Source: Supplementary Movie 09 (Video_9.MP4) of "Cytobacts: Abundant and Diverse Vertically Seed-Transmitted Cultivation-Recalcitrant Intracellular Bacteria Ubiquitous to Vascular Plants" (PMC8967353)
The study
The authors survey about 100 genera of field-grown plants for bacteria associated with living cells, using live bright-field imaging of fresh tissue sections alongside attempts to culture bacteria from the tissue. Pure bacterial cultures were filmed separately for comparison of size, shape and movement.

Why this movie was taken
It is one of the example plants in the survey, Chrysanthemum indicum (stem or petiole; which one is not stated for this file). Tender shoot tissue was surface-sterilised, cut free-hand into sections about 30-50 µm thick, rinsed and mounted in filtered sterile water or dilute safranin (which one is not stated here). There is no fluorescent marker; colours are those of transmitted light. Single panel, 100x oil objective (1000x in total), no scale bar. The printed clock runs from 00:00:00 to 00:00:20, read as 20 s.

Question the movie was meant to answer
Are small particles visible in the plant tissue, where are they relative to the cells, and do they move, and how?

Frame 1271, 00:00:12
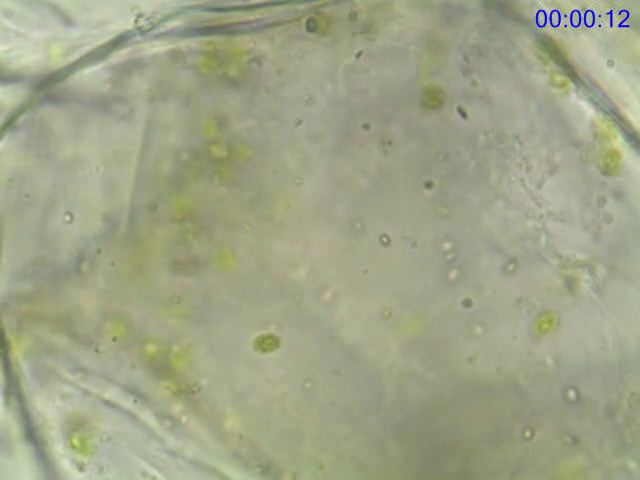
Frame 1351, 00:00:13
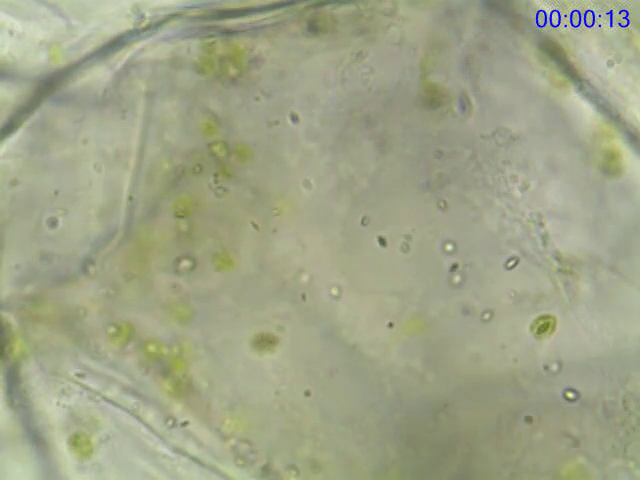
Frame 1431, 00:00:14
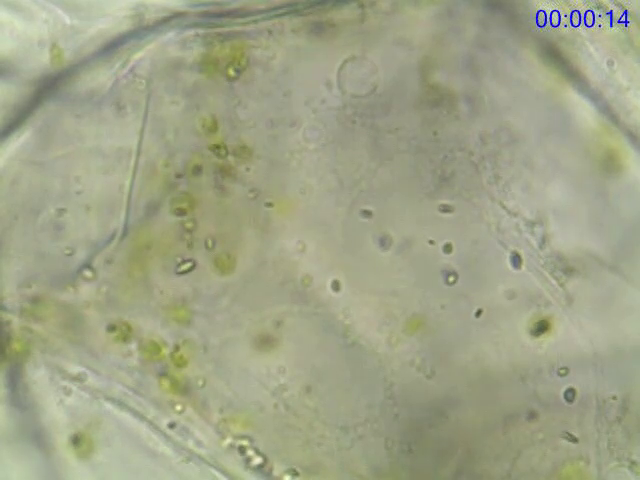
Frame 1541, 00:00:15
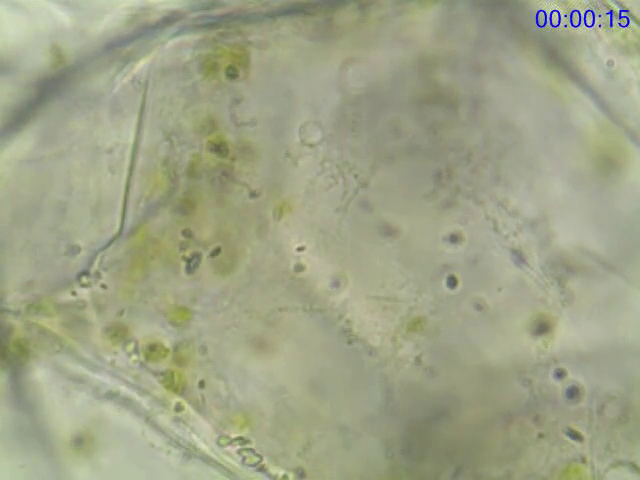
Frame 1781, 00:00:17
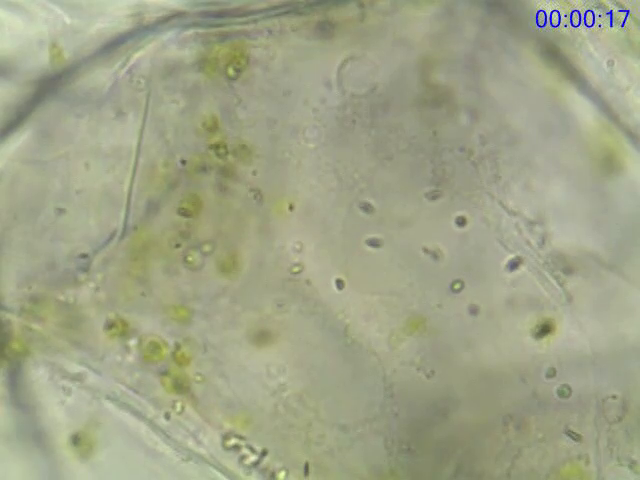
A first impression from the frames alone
Loose bodies appear suspended at several depths, which is awkward for free starch grains. Frames: within single frames near 13-14 s and 17-20 s, some loose bodies are bright-centred and others dark, and they sharpen at different moments of the focus sweep, suggesting depths spread over some micrometres. Established physics: a 2 um starch grain (density about 1.5 g/cm3) in water should sink about 1 um per second and, once settled, thermal motion would lift it only a fraction of a micrometre. Bacteria, being far less dense, would sink several times more slowly, and oil would rise. Inference: if these bodies had minutes to settle in watery fluid, a real depth spread counts against dense free starch, which the notes favoured, unless the fluid is viscous, release was recent, or strands hold the grains. Different shape or orientation could also mix bright and dark appearances.

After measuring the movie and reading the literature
Loose bodies in a plant cell show no sinking
In one Chrysanthemum section, nine loose micrometre-sized bodies lay at different heights and as a group did not sink measurably over about five seconds, which argues against dense, free starch grains but does not show that they are bacteria.

What cannot be tested comes first. The film has no stain, no inverted slide, no depth scale and no known starch grain to prove that sinking would be detected. The conclusion covers nine bodies in one cell.

In the middle of this Chrysanthemum cell, small loose ovals and rods appear bright-centred or dark in the same frame. The reader read this as a spread of depths and argued against free starch.

The spread is supported. Twelve bodies were followed. One was lost and two never crossed to bright. The other nine turned dark as focus went in and bright as it came back, under a fixed rule. Only four of nine did so in one clean step; neighbours or tumbling added crossings in five. Their crossings span 144 frames, keep their order on return (r 0.88) and fit no common tilted plane, although for seven bodies the return fit reached R2 0.56. A curved floor was not tested.

The bodies diffuse. Their mean squared displacement rises nearly in proportion to time, at a rate close to that in water if the scale in Supplementary Figure 1 applies. Thick fluid is therefore unlikely.

They did not sink measurably. Matched to fixed tissue, the nine shifted by -4.9 +/- 8.5 focus frames in 5.34 s, about -0.05 um/s (90% interval -0.21 to 0.09). The five with safest identity gave -14.4 +/- 12.3, and a second measure gave -10.4 +/- 13.7. Free starch of this size should fall 0.46-0.96 um/s. My first report used a wrong return frame for one body; these values replace it.

Some results weaken the case. The return spread is narrower (SD 30 against 48 frames). The depth scale assumes equal vertical and sideways wander, which is partly circular. The layer thickness barely separates from settled starch when only five bodies are kept. Bodies that stayed visible were favoured, and slow vertical flow could carry heavier ones.

Pure cultures in Video_1 and Video_3 show the same mixed contrast. The Video_8 tissue is only suggestive.

So dense free starch is unlikely for these nine bodies. What they are remains untested: bacteria, mitochondria, leucoplasts and light debris would all fit, and diffusion is not swimming. Passages read in the source paper, its Tables S1-S4 and the two tissue figures opened give no settling analysis. The same group already described such particles in different vertical fields (PMC7912260); only the sinking estimate is new. Stains and an inverted, calibrated stack would decide it.

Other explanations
1. One plane, contrast set by orientation (about 5%). For: some bodies tumble (G17); 5 of 9 have extra crossings. Against: 9 of 9 follow focus in opposite order on opposite sweeps, including bodies that look round throughout (A14, D28).
2. Curved floor, or contrast offset by size (about 7%). For: a curved floor was not fitted, size was not tested against crossing, and return R2 was 0.56 for 7 bodies. Against: individual depths changed by -54 to +28 frames between passes.
3. Starch in viscous fluid (about 4%). Against: Stokes in water gives 0.124-0.149 um/px, near the 0.143 from figure bars.
4. Recently released starch still falling (about 2%). Against: velocity intervals exclude the predicted rate.
5. Starch held by strands or lifted by flow (about 7%). For: the MSD of G17 flattens (23 px2 at lag 64); closed vertical flow is untested. Against: most bodies keep diffusing; mean lateral drift is only -1.1, -1.5 px (computed with the old J11 and H30 return frames).

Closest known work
PMC7912260 (keyword passages opened) is nearest. Same: movie legends describe motile particles in different vertical fields, some in vacuoles. Differs: cultured cells; no settling or density measure in the passages read.
PMC4038436 (keyword passages opened). Same: x-y-z bright-field scan of Brownian-like particles of up to 1 um in banana sections, compared with pure cultures. Differs: no settling measure in the passages read.
PMC8967353 (source, passages opened). Same film; no depth analysis found.
PMC6208824 (not opened; abstract only): starch plastids sediment in plant cells.
Left as new: only the sinking estimate for these 9 bodies.

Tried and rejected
Hand-picked crossings, replaced by a fixed rule after J11 was found to carry another body's return frame. I51 was lost to H30's track; K12 and L50 have no crossing. The first report's darkest-point figure (-14 +/- 11.5, 11 bodies) included H30 and L50, whose tracks sat on background; without them it is -10.4 +/- 13.7. Threshold sizes were unstable (4-16 px), so radii of 4-7 px were scanned. A bright clump was contaminated by focus change as a static control (MSD up to 35 px2). Video_8 was first called a repeat by eye; counts make it suggestive only. Frames 1-320 were compared by eye only. Duplicate frames about every 100 frames and key-frame jumps were judged too few to make the spread.

